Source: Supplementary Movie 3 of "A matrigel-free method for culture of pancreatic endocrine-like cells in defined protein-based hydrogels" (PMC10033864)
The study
The authors make recombinant gel-forming proteins carrying a cell-binding peptide, from fibronectin (PEP-FN) or mimicking laminin alpha 3 (PEP-LAMA3), and use them for 3D culture of pancreatic cells dissociated from 8-day-old mice.

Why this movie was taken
It follows dissociated pancreatic cells after plating in PEP-FN hydrogel (culture gels are 2% w/v), for comparison with cells in liquid medium without a gelling agent. Wide-field transmitted-light microscopy, one panel, no fluorescent marker or stain described. One image every 10 min for about 17 h, played at 5 frames per second. The red clock at top left runs from 0 to 17:00:00 (h:min:s). Scale bar 100 µm. The black bands above and below are not part of the image.

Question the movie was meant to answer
How do the positions and grouping of the plated cells compare over the 17 h?

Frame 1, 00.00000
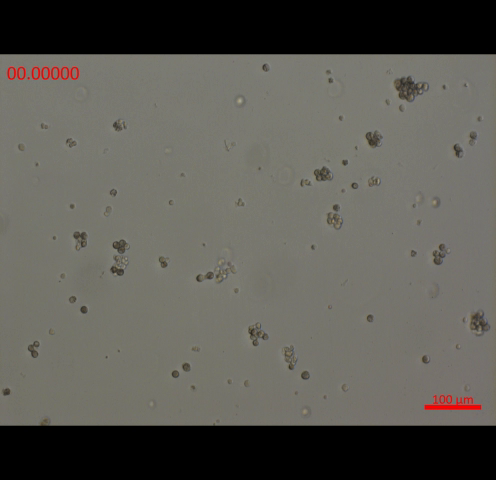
These are pancreatic cells from 8-day-old mice, probably a mixture of acinar, ductal, endocrine and stromal cells, which cannot be told apart without markers. In the gland, cadherins and junctions bind epithelial cells to one another and integrins anchor them to matrix. Dissociation breaks many of these contacts and cells round up. In liquid, such cells can drift, collide and re-adhere. In PEP-FN, the protein network should restrain drift, while its fibronectin peptide offers integrins a foothold that could support survival, spreading or migration. The movie therefore asks whether cells stay where they were plated, or move and gather into larger groups.

At time zero the population is scattered but not fully single: rounded cells about 10–15 µm across lie alone, in pairs, and in lumpy clusters reaching roughly 60 µm. Cell outlines remain distinct within the clusters, so these are loosely packed groups rather than compacted spheroids. They could be remnants of incomplete dissociation or cells that re-adhered before filming; one frame cannot decide. Almost every cell is round, as expected soon after dissociation; one small V-shaped body is already angular and may be a distorted cell or a fragment. Some cells are blurred, suggesting that they sit at different depths, as they would if suspended in a gel. The smallest particles may be blood cells or fragments, and viability cannot be judged here.

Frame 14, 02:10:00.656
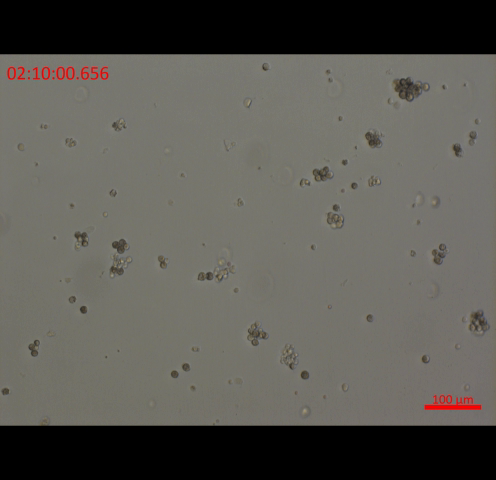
Most pancreatic cells are being held where they were plated, but a few have begun to move or change shape. Over about two hours, nearly all single cells and clusters keep their positions relative to one another, and separate clusters do not merge. Cells in free liquid would usually drift more, so this fits confinement by the PEP-FN network, although settling onto the dish or gel floor could also hold them.

The clearest exception is one member of a pale pair near the left-most large cluster. It leaves its round partner by about 01:20, stretches to roughly 20 µm and covers about 60 µm to meet that cluster at 02:10. Its polarised shape suggests actin-driven crawling, so local joining is still possible. An isolated blurred cell behaves differently: after about 01:40 it comes into focus, shifts about 13 µm and becomes lopsided, as a cell might on meeting a surface it can grip.

Neighbouring cells also adjust. One pair closes its small gap, and several loose clusters rearrange, one becoming broader and knobbly; renewed cadherin adhesion, cortical tension or blebbing could do this.

Some cells are already failing. One small isolated cell turns pale within 10 min at 02:00 without moving, and others fade more slowly, which suggests leaking membranes, though no viability dye confirms it.

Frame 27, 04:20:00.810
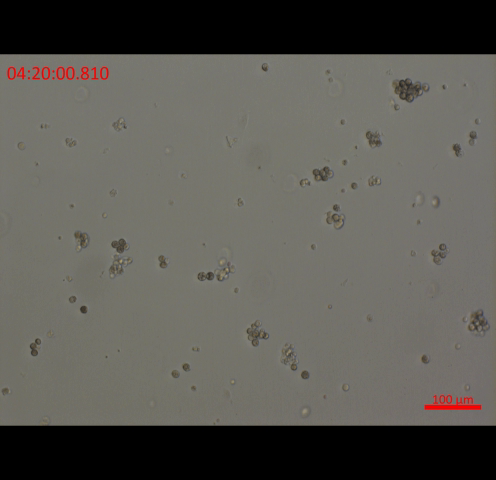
One cell now spreads and crawls, while others probably die in place. The cell that had just come into focus sends out a thin process at 02:20, flattens by 02:40 and then moves as a thin fan-shaped body, covering about 40 µm by 04:20 with a broad curved front. A round cell becoming a flat, polarised one points to adhesion and actin-driven protrusion. The fibronectin peptide could supply the grip, but so could the dish or gel floor. A small cell below the left-hand clusters has also become flat and angular by about 03:30.

Cell failure continues. One isolated single cell is dark until about 03:00, paler by 03:20 and a faint remnant from 03:40, while its neighbours stay sharp, so general defocus does not explain it. Such in-place fading suits membrane rupture after enzymatic dissociation and loss of anchorage. Several other single cells fade more gradually, over two to three hours, which could be slow leakage, swelling or loss of dense contents.

Spacing between clusters is essentially preserved and none merge, which strengthens the case for confinement. The two small cells below the largest cluster shift only a few micrometres but sharpen, as if changing depth.

Within two clusters, cell borders blur into larger, smoother lobes, one of them between 02:50 and 03:20. Cadherin-driven compaction could do this, but so could swelling or blebbing of damaged cells.

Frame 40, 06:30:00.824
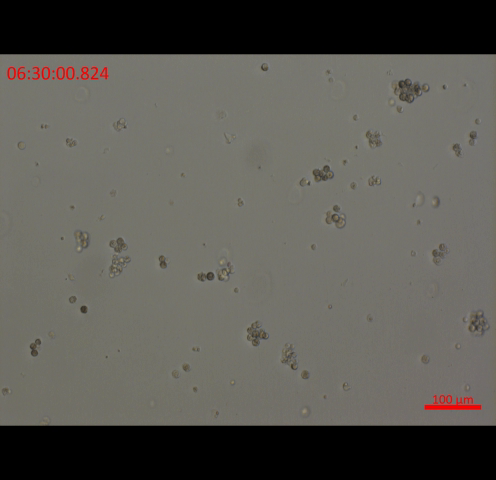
More of the pancreatic cells probably lose integrity, while the spread cell goes on exploring. The isolated cell beside a large cluster pales progressively from about 05:00, a single cell just above a pale cluster fades by about 05:50, and a pair of isolated round cells fades over the whole interval. One member of a dark pair is broken into smaller lobes while its partner stays round and dark. This contrast beside an intact neighbour argues against a focus change and suggests blebbing or apoptotic fragmentation, though no viability marker confirms it. A tiny isolated cell disappears between 06:00 and 06:10 with nothing touching it; lysis of an erythrocyte would fit, as would loss from focus.

Several cluster members are also paler, and some lobes look rounder and more separate. This weakens the earlier compaction idea and favours swelling or rounding of poorly joined cells.

The spread cell reaches the V-shaped body near 04:50, turns back as a thin sheet and has contracted into a compact round form beside it by 06:30, so its adhesion is reversible. One small single cell near the upper clusters moves about 20 µm over roughly two hours, without visible protrusions; drift through a looser pocket or slow migration could explain it. The large clusters neither merge nor spread into the matrix.

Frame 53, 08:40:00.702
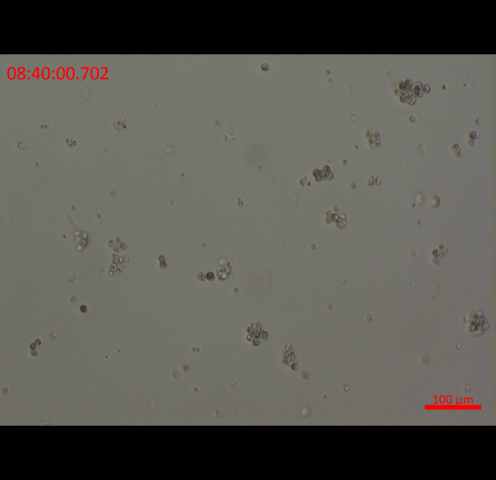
A growing minority of cells attaches, polarises and crawls, while most stay rounded and in place. Below the largest cluster, a pale cell meets a small rounded neighbour by about 07:00. They overlap, and by 08:10 one of them has pulled away as a spindle, ending as a thin triangular cell 75–95 µm from the pair's start. The other stays round and ends 25–30 µm away, so it was probably dragged or pushed. Directed travel with changing shape indicates actin-driven migration. A stromal cell or macrophage is a plausible guess. Integrin binding to PEP-FN could provide traction, but so could the dish or gel surface.

From the left-most large cluster, a whole flat cell emerges at about 06:50, sits just outside with a fine process ahead, then turns back toward the cluster by 08:40. It may be the cell that crawled there earlier, using the cluster as a foothold.

Below the left-hand clusters, the small angular cell stretches into a spindle and touches the paler of two single cells between 08:00 and 08:20. That round cell, already fading, loses most of its remaining contrast by 08:40. The visitor could be damaging it, probing a dying cell, or arriving by chance.

The V-shaped body becomes more curved, and a small cell near the upper clusters becomes slender from about 07:40. The large clusters still do not merge.

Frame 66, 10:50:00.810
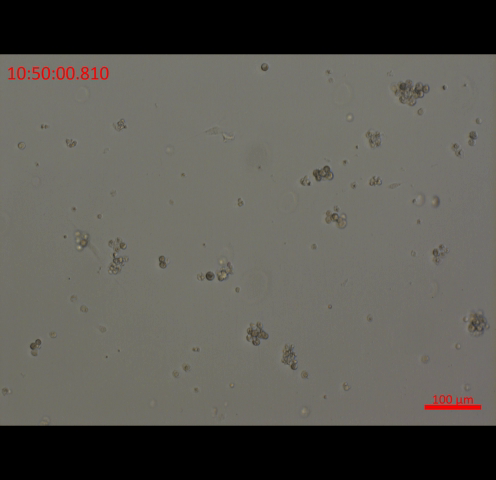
The migrants widen their search, while rounded cells keep losing integrity in place. The triangular migrant below the largest cluster ends about 80 µm further on, elongated beside a small cluster. The roaming cell below the left-hand clusters travels over 200 µm along a looping path and ends about 100 µm from where it began, repeatedly changing shape and direction. That suits actin-driven crawling by a macrophage or stromal cell, though identity remains a guess.

The roamer reaches the dark, isolated cell at about 10:00. That cell begins to pale at 09:40–09:50, just before or as the visitor arrives, becomes a swollen, pale ring by 10:30 and is a faint remnant by 10:40, suggesting membrane failure. This is the second cell to fade around a visit from the same migrant. A phagocyte drawn to failing cells would fit, as would direct damage, but most other cells faded with no visible visitor.

Next to the V-shaped body, the cell that had crawled early and then rounded up flattens again from about 10:10 and touches it by 10:50, so it can switch between rounded and motile states. The cell at the left-most cluster draws back into it, and from 09:10 a process grows out of the opposite side, thick by 10:20, as if the same cell had passed through or beneath the group. A round cell below the largest cluster shifts about 20 µm with no migrant touching it. The large clusters remain separate and in place.

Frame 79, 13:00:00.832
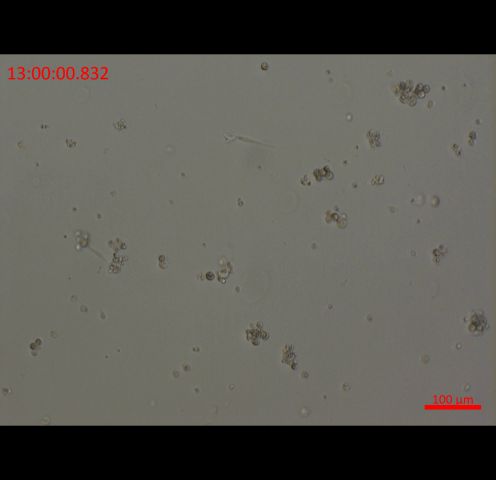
The mobile minority of cells explores its surroundings without gathering the rounded majority. The triangular migrant loops away from the small cluster, comes back by 11:40, slips under it, emerges along its lower edge at 12:00–12:20 and is clear by 12:40, then covers about 30 µm in 20 min. The cluster is rearranged and shifted only a few micrometres, so this contact was transient, with no lasting adhesion. Passing beneath the group suggests that the migrant uses a surface below it.

The re-spread cell beside the V-shaped body stretches into a spindle, glides across it and extends beyond to about 90 µm, while the V-shaped body stays put. Long processes at both ends suggest a fibroblast or stellate cell with strong traction. The process from the left-most cluster persists and reaches toward the adjacent cluster, but does not draw them together. The roaming cell below those clusters covers well over 100 µm yet ends only about 25 µm from where it began.

The round cell below the largest cluster moves steadily about 20 µm with no migrant touching it and becomes slightly oval, so it is probably moving on its own rather than being dragged.

Rounded cells continue to fail: the lower member of the dark pair near the left-hand clusters pales after 12:40, beside an intact partner, and an isolated small cell also pales.

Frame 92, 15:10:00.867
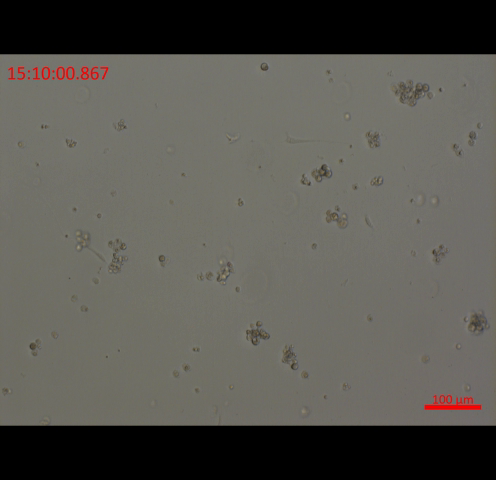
The mobile cells pull further apart from the static majority, with two distinct styles of migration. The spindle cell sends a long, thin process ahead until, at 14:00, it spans about 140 µm and touches debris beside a dark cluster. It then redirects the process toward another cluster and its body follows, leaving the V-shaped body by about 14:00 and ending roughly 100 µm from it. Extending a front, gripping and retracting the rear is mesenchymal crawling, so a fibroblast or stellate cell remains plausible. By contrast, the pale migrant near the small and pale clusters repeatedly turns and alternates between compact and elongated shapes, covering about 150 µm for only about 50 µm of net displacement. That searching path better suits a macrophage, though this is unproven. The roaming cell below the left-hand clusters moves about 60 µm while staying mostly round.

The large clusters stay separate, although one small neighbour moves about 15 µm to the edge of the largest, a local approach.

Rounded cells still fail: the dark cell beside a pale cluster fades between 14:50 and 15:10, a member of a dark trio pales between 14:30 and 15:10, and a tiny isolated cell, possibly an erythrocyte, vanishes between 14:10 and 14:20. None has a migrant visibly touching it, which supports intrinsic membrane failure over attack, though the tiny cell could simply have left focus.

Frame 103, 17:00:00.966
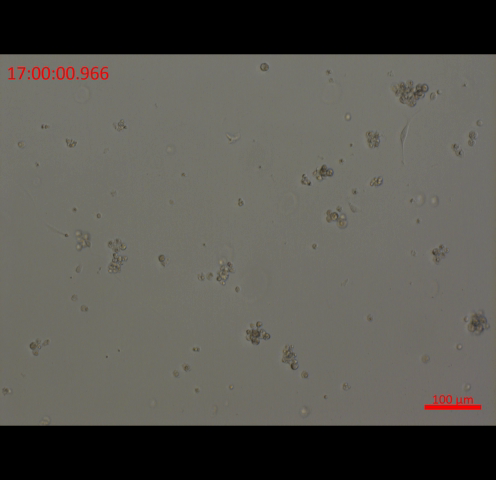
The migrants finish the movie by passing clusters rather than drawing them together. The spindle cell shortens, re-elongates toward the small cluster ahead, reaches its edge by 16:10 and is on the far side by 16:30. By 17:00 it has turned and stretched to about 100 µm. Its body covers roughly 200 µm in under two hours, yet the cluster barely moves, suggesting weak adhesion between them. That is over 100 µm per hour, fast for a fibroblast, so my stromal guess is less secure.

At the left-most cluster, the process toward its neighbour shortens, while a thread that reaches over 100 µm grows from the opposite side. This favours a motile cell using the cluster as a stopover. The other pale migrant returns to linger beside the pale cluster. A small round cell near the dark trio sends a thin process toward it at 15:50 and pulls its body about 17 µm to the group by 16:40, so this local joining is active.

Beside the largest cluster, the small cell that had come close now lies slightly apart again, with a tiny particle drawn up next to it, so that contact was not secure.

Over 17 h, most rounded cells and clusters keep their places, with only local additions. That fits gel confinement, but attributing it to the gel requires the liquid control.

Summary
Dissociated pancreatic cells of unknown type start as rounded single cells and loose clusters. Over 17 h most stay in place: the larger clusters shift by about 3 µm (median), none merge, and only a few single cells join or approach neighbours. Restraint by the gel network is the likely cause, although settling or adhesion to a surface could contribute.

Cell condition changes more than grouping. From about 01:00, isolated cells and cluster members turn pale in place, some within 10–40 min and others over hours, and by the end nearly all initially dark isolated cells have lost 40% or more of their contrast. Loss of membrane integrity after dissociation is probable, but unproven without a viability dye.

A few pale cells crawl from early on, presumably by actin-driven traction. One reaches the left-most cluster at 02:10. Another flattens at 02:20–02:40, rounds up by 06:30, spreads again after 10:10 and becomes the spindle cell whose body covers roughly 200 µm after 15:10. From about 07:00 more cells crawl. Migrants touch clusters, pass beneath or beside them, and mostly leave, shifting them by only a few micrometres.

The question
The movie answers its own half clearly: the plated cells largely keep their positions and grouping. Comparing 00:00, 08:40 and 17:00 shows the same large clusters at nearly the same spacing, with none merging. Exceptions are the migrants (02:10, 08:40, 13:00, 17:00), small cells that shift 10–25 µm, and local joining, such as the small cell that reaches the dark trio by 16:40.

The authors' companion movies supply the comparison. In liquid medium, clusters travel tens of micrometres within the first hours and several join into larger groups. In the sister gel with the laminin-mimicking peptide, clusters shift by about 3 µm, as here. So gel culture, rather than the fibronectin peptide in particular, goes with the stability. Each condition is one field, and the liquid field is denser, which favours collisions. Fading also means that a stable position does not imply a healthy cell.

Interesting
First, rounded cells fade in place at different times, mostly with no migrant touching them, but two fade around visits from the same roaming cell (08:00–08:40 and 09:40–10:40). Anchorage-loss death or delayed dissociation damage could explain most; a phagocyte seeking failing cells could explain the visits. I am fairly confident of membrane failure, less so of its cause. Propidium iodide with a caspase reporter, with and without a caspase inhibitor, and a peptide-free gel would test it.

Second, migrants differ: a long spindle cell and compact cells that turn repeatedly. They might be fibroblast or stellate cells and macrophages; in other work, fibronectin supports macrophage migration with larger net displacement than collagen I or fibrinogen [PMC3653827]. The behaviours are clear, the identities guesses, and at least one small cell also travels over 100 µm in the laminin-mimic gel, so the fibronectin peptide may not be required. PDGFRα and F4/80 staining after tracking could identify them; z-stacks and integrin blockade would show whether they cross the gel or a surface, and whether they need the peptide.

Third, clusters stay lumpy, without lasting compaction into smooth spheroids. Weak cadherin junctions, low contractility or dying members could be responsible. I am moderately confident of the absence and unsure of the reason. E-cadherin and actin imaging, with gentler dissociation and viability sorting, could separate these.

